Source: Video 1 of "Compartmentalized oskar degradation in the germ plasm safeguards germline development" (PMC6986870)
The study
The germ plasm, a cytoplasmic domain at the posterior of the Drosophila embryo, holds at least two types of RNA-protein granule. Germ granules carry mRNAs needed for germline development; founder granules contain oskar mRNA. The authors ask how the two are handled around the time pole cells (germ cell progenitors) form.

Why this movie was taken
To compare the two granule types live in the same embryo. Germ granules are labelled with Vasa-mCherry, shown green; founder granules with GFP-Staufen, shown red (display colours are swapped relative to the fluorophores). Nuclei and membranes are not labelled. Single panel, spinning-disc confocal, 60x objective, posterior toward the top. It starts when nuclei have reached the posterior. Captured at 5 frames per second, 600 frames (2 min); this file has 359 frames, probably resampled, so about 0.33 s per frame if it covers the full recording. No scale bar or clock is given.

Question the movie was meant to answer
How do germ granules and founder granules each move and distribute over this period, and do they behave alike or differently?

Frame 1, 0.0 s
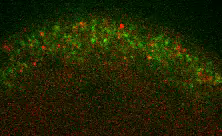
The posterior pole of this early Drosophila embryo is still a syncytium, with nuclei sharing one cytoplasm, and its germ plasm is about to be partitioned into pole cells. Two kinds of RNA-protein granule occupy it. Germ granules, marked by the helicase Vasa, carry mRNAs such as nanos that the germline needs. Founder granules, marked by the RNA-binding protein Staufen, hold oskar mRNA, whose protein assembled the germ plasm during oogenesis. From other work, incoming nuclei bring centrosomes, and dynein carries germ granules along astral microtubules toward them, which helps pole cells inherit the granules. The recording tests whether founder granules follow the same route or are handled separately.

At the start, both populations share a cortical cap that follows the smooth curve of the pole, with no pole buds evident. Vasa puncta are numerous and crowded, while distinct Staufen puncta are sparser, a few of them very bright. Many Staufen puncta lie beside Vasa puncta rather than on them, consistent with separate particles; the few mixed spots could be neighbours below the resolution limit. Deeper cytoplasm holds mostly diffuse, noisy Staufen signal. The nuclei are unlabelled, and no obvious Vasa cluster yet betrays their positions. Movement cannot be judged from one frame.

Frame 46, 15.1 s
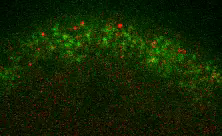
The two granule types are beginning to behave differently. Germ granules are gathering: the fairly even Vasa band has become patchier over about 15 s, with denser groups on either side of the pole tip, the one on the right flank extending slightly deeper into the cytoplasm. This probably reflects dynein carrying granules along astral microtubules toward centrosomes of arriving nuclei, although neither is labelled, and bulk cytoplasmic flow or granules entering the focal plane could contribute.

Several founder granules do not join these groups. The brightest Staufen punctum stays almost fixed at the outer edge of the cap throughout, as does another along the left shoulder, while a deeper one on the left drifts only slightly. Their persistence suggests tethering or crowding near the cortex, or simply weak coupling to motors. Other Staufen puncta fade or vanish, possibly by leaving the focal plane. The diffuse Staufen signal falls mostly within the first 3 s and equally in the deep cytoplasm, so it is probably an imaging effect at the start of illumination, and should not be read as protein loss.

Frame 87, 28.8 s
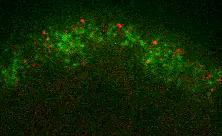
Germ granules keep gathering, now into separate foci rather than a continuous cap. The Vasa group left of the pole tip tightens gradually over these 14 s, the right-flank group stays dense, and another has become distinct at the far-left edge. Between them Vasa thins, leaving only a shallow band under the tip. Several regularly separated foci fit granules converging on individual centrosomes better than bulk flow, which should sweep neighbours together. The Vasa-poor zone beneath the tip could be a nucleus flanked by two foci, but that is a guess without a nuclear marker.

Founder granules largely stay out of this rearrangement. The brightest Staufen punctum remains in place at the tip, and two on the left shoulder shift only slightly outward, away from the tightening Vasa group. Others sit at the margins of the foci, including a mixed spot at the inner edge of the right one, so the separation is not absolute. The outward shift may reflect the cortex beginning to bulge, although no bud is evident.

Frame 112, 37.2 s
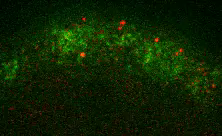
Germ granules keep their separate foci. The two large Vasa groups flanking the pole tip hold their places, the far-left one is slightly more compact, and another gathers low on the right flank, where some Staufen signal mixes with it. This still fits centrosome-directed transport, now more maintenance than rapid gathering.

A bright founder granule appears within about 1.4 s at the inner edge of the left Vasa group, then stays there without being drawn in. Its abrupt arrival suggests entry into the focal plane. It carries some Vasa-channel signal, so overlap or association is possible. A second Staufen punctum appears just beneath the bright one at the tip and stays beside it, with no clear fusion, while one on the left shoulder fades.

The cortical founder granules and the deeper one all shift outward slightly and by similar amounts, so the earlier suggestion of a local cortical bulge now looks less likely than movement of the whole pole or sample drift.

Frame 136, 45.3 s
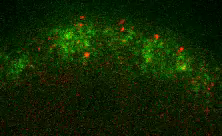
Germ granules are still being sorted into smaller foci. The broad right-flank Vasa group resolves into two: one nearer the tip and one farther down the flank, the latter brightening mainly after about 42 s, with thinner Vasa signal between them. Two centrosomes each collecting granules could produce this pattern, but that remains a guess without labelled microtubules. The far-left focus moves as a unit along the cortex toward the tip, possibly following a moving centrosome or nucleus.

Founder granules still do not gather with them. The deep Staufen punctum drifts slightly away from the left Vasa group, despite lying at its edge, so proximity alone does not draw it in. At the tip, the pair moves slightly apart, supporting two separate particles; the outer one dims from about 42 s, probably from defocus or bleaching. Another punctum appears beneath the left-shoulder one and persists. The lower right focus contains some mixed signal, so local overlap remains possible.

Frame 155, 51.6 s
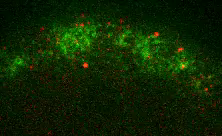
A founder granule now makes the fastest clear move so far, and it goes away from the germ granule focus. The deep Staufen punctum stays at the edge of the left Vasa group until about 49.6 s, then travels inward by roughly two of its own diameters in 2 s, while that Vasa group and the cortical Staufen puncta hold their places. This rules out whole-sample drift and weakens the earlier idea that founder granules simply couple poorly to motors. A start after a pause suggests release or a short motor-driven run, perhaps toward microtubule plus ends if the Vasa group surrounds a centrosome, but a local flow is also possible. The punctum takes a weak Vasa signal with it, which similarly bright cortical Staufen puncta largely lack, so it may be a founder granule with some Vasa bound or a germ granule attached.

Germ granules keep sorting: the two right-flank foci move apart, their spacing growing by about a third since 43 s, and the Vasa between them thins, as expected if two centrosomes were separating around a nucleus. The left group becomes rounder, and thin Vasa signal beneath the tip condenses into a small focus. The inner Staufen punctum of the tip pair fades after about 47 s, probably leaving focus, and the lower right Vasa focus still contains Staufen signal, so exclusion remains incomplete.

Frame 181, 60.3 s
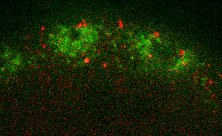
The deep founder granule has reversed course, so its inward run was not a committed departure from the germ granules. The bright Staufen punctum creeps inward until about 56 s, hesitates, then moves back outward by about one diameter between 57 and 60 s. Cortical Staufen puncta largely hold their places, and a smaller Staufen punctum that appears nearby at about 58 s stays put meanwhile, so a shared flow is less likely. Alternating motor-driven runs on microtubules would fit, making the earlier plus-end-only suggestion too simple, but local stirring remains possible.

Just before the last frame a short stretch of recording is probably missing, perhaps 2 s: the Vasa pattern, several Staufen puncta and the diffuse Staufen signal all change at once. The deep granule's jump to near the left Vasa group there gives no speed, and the Staufen brightening near the tip need not be recruitment.

Germ granules start to clear from enclosed areas. A Vasa-poor gap opens inside the left group from about 56 s, and the area between the two right-flank foci goes on thinning. The small Vasa focus beneath the tip fades after about 54 s, so it was not a lasting gathering site.

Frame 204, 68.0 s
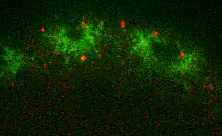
Germ granules now outline Vasa-poor pockets. The gap in the left group persists and opens toward the cortex, turning that group into a cup, while a larger gap clears between the two right-flank foci as both become denser. The right-hand pattern suits a nucleus flanked by two granule-collecting centrosomes. The smaller left gap could instead be a centrosome core ringed by granules, or the edge of a nucleus, but without markers both remain guesses.

The deep founder granule stops its outward run by about 61.7 s and then holds at the lower margin of the left Vasa group without entering it. Its smaller neighbour fades after about 64 s, probably leaving focus. Another Staufen punctum persists from about 63 s in Vasa-poor cytoplasm between the left foci. Cortical puncta largely stay put. The raised Staufen background at 60.3 s quickly subsides, but puncta remain on the left group's outer edge, so those are genuine founder granules even if their brightening was partly an imaging effect.

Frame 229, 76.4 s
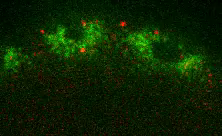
Germ granules continue to clear from enclosed regions. The pocket in the left Vasa group widens until about 74 s, to roughly three fifths of the length of the one between the right-flank foci, leaving two arms joined by a deeper bridge. A pocket this large fits the edge of a nucleus with granules collecting on its flanks better than a centrosome core ringed by granules, although neither structure is labelled. The right-hand pocket also empties further, and its two foci move slightly farther apart, so that arrangement is still developing rather than settled; centrosomes moving along the nuclear surface could carry them.

The deep founder granule, after its pause, makes another outward step between 70.7 and 72.4 s, then creeps farther and reaches the lower rim of the left Vasa group. Staufen puncta at the cortex barely move, so this is local. It has now come to overlap the germ granules, which corrects the view that it stays outside them; dynein-driven movement toward the same centrosome is possible, but so is drift into crowded cytoplasm. The elongated Staufen signal at the tip becomes compact, by defocus or close apposition, with no fusion resolved.

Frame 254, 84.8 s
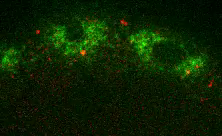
Germ granules hold their arrangement around the two pockets, and the borders sharpen. The right pocket lengthens modestly as the lower flank focus shifts away from the tip, leaving a thin Vasa rim on its deeper side. This oval, granule-free outline strengthens the nucleus reading; its lengthening could reflect a growing nucleus or separating centrosomes, or a changing optical section.

Founder granules keep mostly to the margins. The deep Staufen punctum jitters at the lower rim of the left cup without penetrating it, so its approach ended in lingering contact rather than gathering. The left-shoulder punctum creeps along the cortex away from the cup. In the lower right focus, the mixed signal resolves by 79.1 s into a distinct Staufen punctum, which shifts toward the focus's deeper edge, so overlap there need not mean lasting association. The compact tip signal separates into two puncta from 79.1 s, favouring close apposition over fusion. Puncta on the outer edges of the left cup and upper right focus fade, probably leaving focus.

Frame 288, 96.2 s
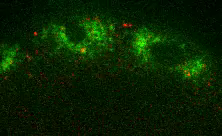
Germ granules keep both pockets, so these look like lasting features rather than passing gaps, but the collections around them shift. Around the left pocket, the arm nearer the tip stays dense while the far arm and the deeper bridge become thinner and looser, with some Vasa spreading outward along the cortex; the dense part of the far arm shrinks by about half. Granules may be redistributing around an enlarging nucleus, or the optical section may have shifted. The right pocket lengthens by about a tenth as its two foci move farther apart, and its faint deeper Vasa rim fades, which suits centrosomes still separating along a nucleus.

The deep founder granule shifts outward into the left cup's lower rim by about 90.5 s, then backs off slightly by 94 s. Its more mixed signal shows greater overlap with Vasa, amending the earlier view that it only touched the margin, but the partial retreat argues against steady delivery to a centrosome. Meanwhile the tip pair shifts slightly inward and pivots until the two puncta lie along the cortex. They move together without fusing, suggesting a shared tether or confinement. A Staufen punctum also persists at the deeper edge of the lower right focus, so founder granules are not strictly excluded.

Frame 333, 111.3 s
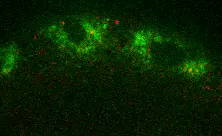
Founder granules now separate from one another along the cortex, while germ granules keep their places around both pockets. The tip pair comes apart: one Staufen punctum moves toward the left Vasa cup by about 104 s and then stops just short of it, while its partner barely moves and is lost by 111.3 s. This corrects the earlier suggestion of a shared tether; a short motor-driven run or local cortical flow could have moved one without the other. Another Staufen punctum, present at the cup's far arm from 96.2 s, slides outward by about one diameter over the next 4 s and then persists at the arm's outer end; the left-shoulder one stays nearly in place but dims late.

The deep founder granule's signal drops to less than half within about 1.3 s, by 97.5 s, leaving only a faint mixed remnant at the cup's lower rim, so it probably leaves focus rather than dissolving. From about 104 s a mixed spot persists inside the cup's near arm, with no visible approach, so it cannot be identified as the same granule. Overlap this deep in a Vasa group, and again in the compact lower right focus, shows that founder granules are not strictly excluded, although it does not prove binding.

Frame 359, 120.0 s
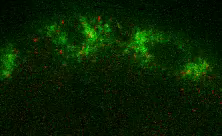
Germ granules end the recording still collected in lasting foci, while founder granules remain mostly scattered, so the two behave differently even at shared sites. The left Vasa cup loosens over these 9 s: its deeper bridge thins and its far arm breaks into clumps, while the near arm stays dense. Granules may be redistributing around the presumed nucleus, or the optical section may have shifted. The right pocket and its foci persist, still fitting centrosomes holding granules beside a nucleus.

One Staufen punctum stays fixed at the far arm's outer end, and another brightens in place above the near arm, suggesting cortical confinement. The left-shoulder punctum is bright again around 117 s, so its earlier dimming was probably defocus rather than loss; the one near the tip fades by 117 s. A deeper punctum holds from about 114 to 118.7 s, then cannot be followed. The mixed spot in the near arm becomes less distinct, so lasting association there remains unproven. No pole bud is evident.

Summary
The posterior germ plasm sorts two RNA-protein granule types differently as nuclei arrive. At 0 s, Vasa-marked germ granules and Staufen-marked founder granules share one cortical cap, mostly as separate particles. Germ granules gather into denser groups by 15 s and separate foci by 29–37 s. The right-flank group splits from about 42 s, and the spacing of its two foci nearly doubles by 107 s as the area between them empties. A pocket opens inside the left group from about 56 s, and both pockets are clear by 68 s. This layout lasts until 120 s, although the left cup's far arm and bridge loosen. Known transport of germ granules on astral microtubules toward centrosomes (PMC9812407) explains the pattern well, with the pockets probably being nuclei, but neither microtubules nor nuclei are labelled.

Founder granules stay scattered. Many remain near the cortex, while a deep one moves inward at 50–52 s, reverses before 60 s and reaches the left cup's rim by 76 s. Some overlap germ granule foci. No pole bud is evident, so the movie covers sorting before pole cells form. A short stretch, perhaps 2 s, is probably missing just before 60.3 s.

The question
The movie answers partly: the distributions differ clearly, the mechanisms remain unresolved. Germ granules change from a broad cap (0 s) to foci (37.2 s) that surround Vasa-poor pockets (68.0 and 84.8 s) and persist at 120 s. Founder granules do not gather with them: Staufen puncta remain near the cortex or at focus margins at 37.2 and 60.3 s, and move individually. Separation is incomplete, because Staufen overlaps Vasa in the left cup's rim and lower right focus at 84.8 s. Puncta leaving focus, probable bleaching and the missing stretch limit tracking and prevent conclusions about founder granule loss. The movie cannot show motor dependence, or which granules pole cells inherit.

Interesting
1. The deep founder granule pauses, runs inward, then reverses (about 50–60 s) while cortical puncta largely hold still, and it carries a weak Vasa signal throughout that similarly bright cortical puncta mostly lack. It may switch between opposing motors, perhaps through attached Vasa-containing material, though local flow is possible. Confidence is moderate for the reversal, low for motors and attachment. Volumetric tracking with labelled microtubules, with and without acute dynein inhibition, would test this.

2. Cortical founder granules can stay near one another without fusing: the tip pair separates by 84.8 s, pivots together by 96 s, then parts by 104 s. This suggests local confinement rather than a lasting shared tether. Confidence is moderate, since it rests on one pair. Tracking many pairs after mild actin disruption would test cortical confinement.

3. The two right-flank foci move apart steadily from about 42 to 107 s, while the left cup's far arm loosens after 85 s and its tip-side arm stays dense. Centrosome pairs separating around neighbouring nuclei, seen at different angles, could produce both. Confidence is moderate for the separation, low for the cause, because a shifting optical section could mimic part of it. Three-dimensional imaging with labelled centrosomes and nuclei would decide.

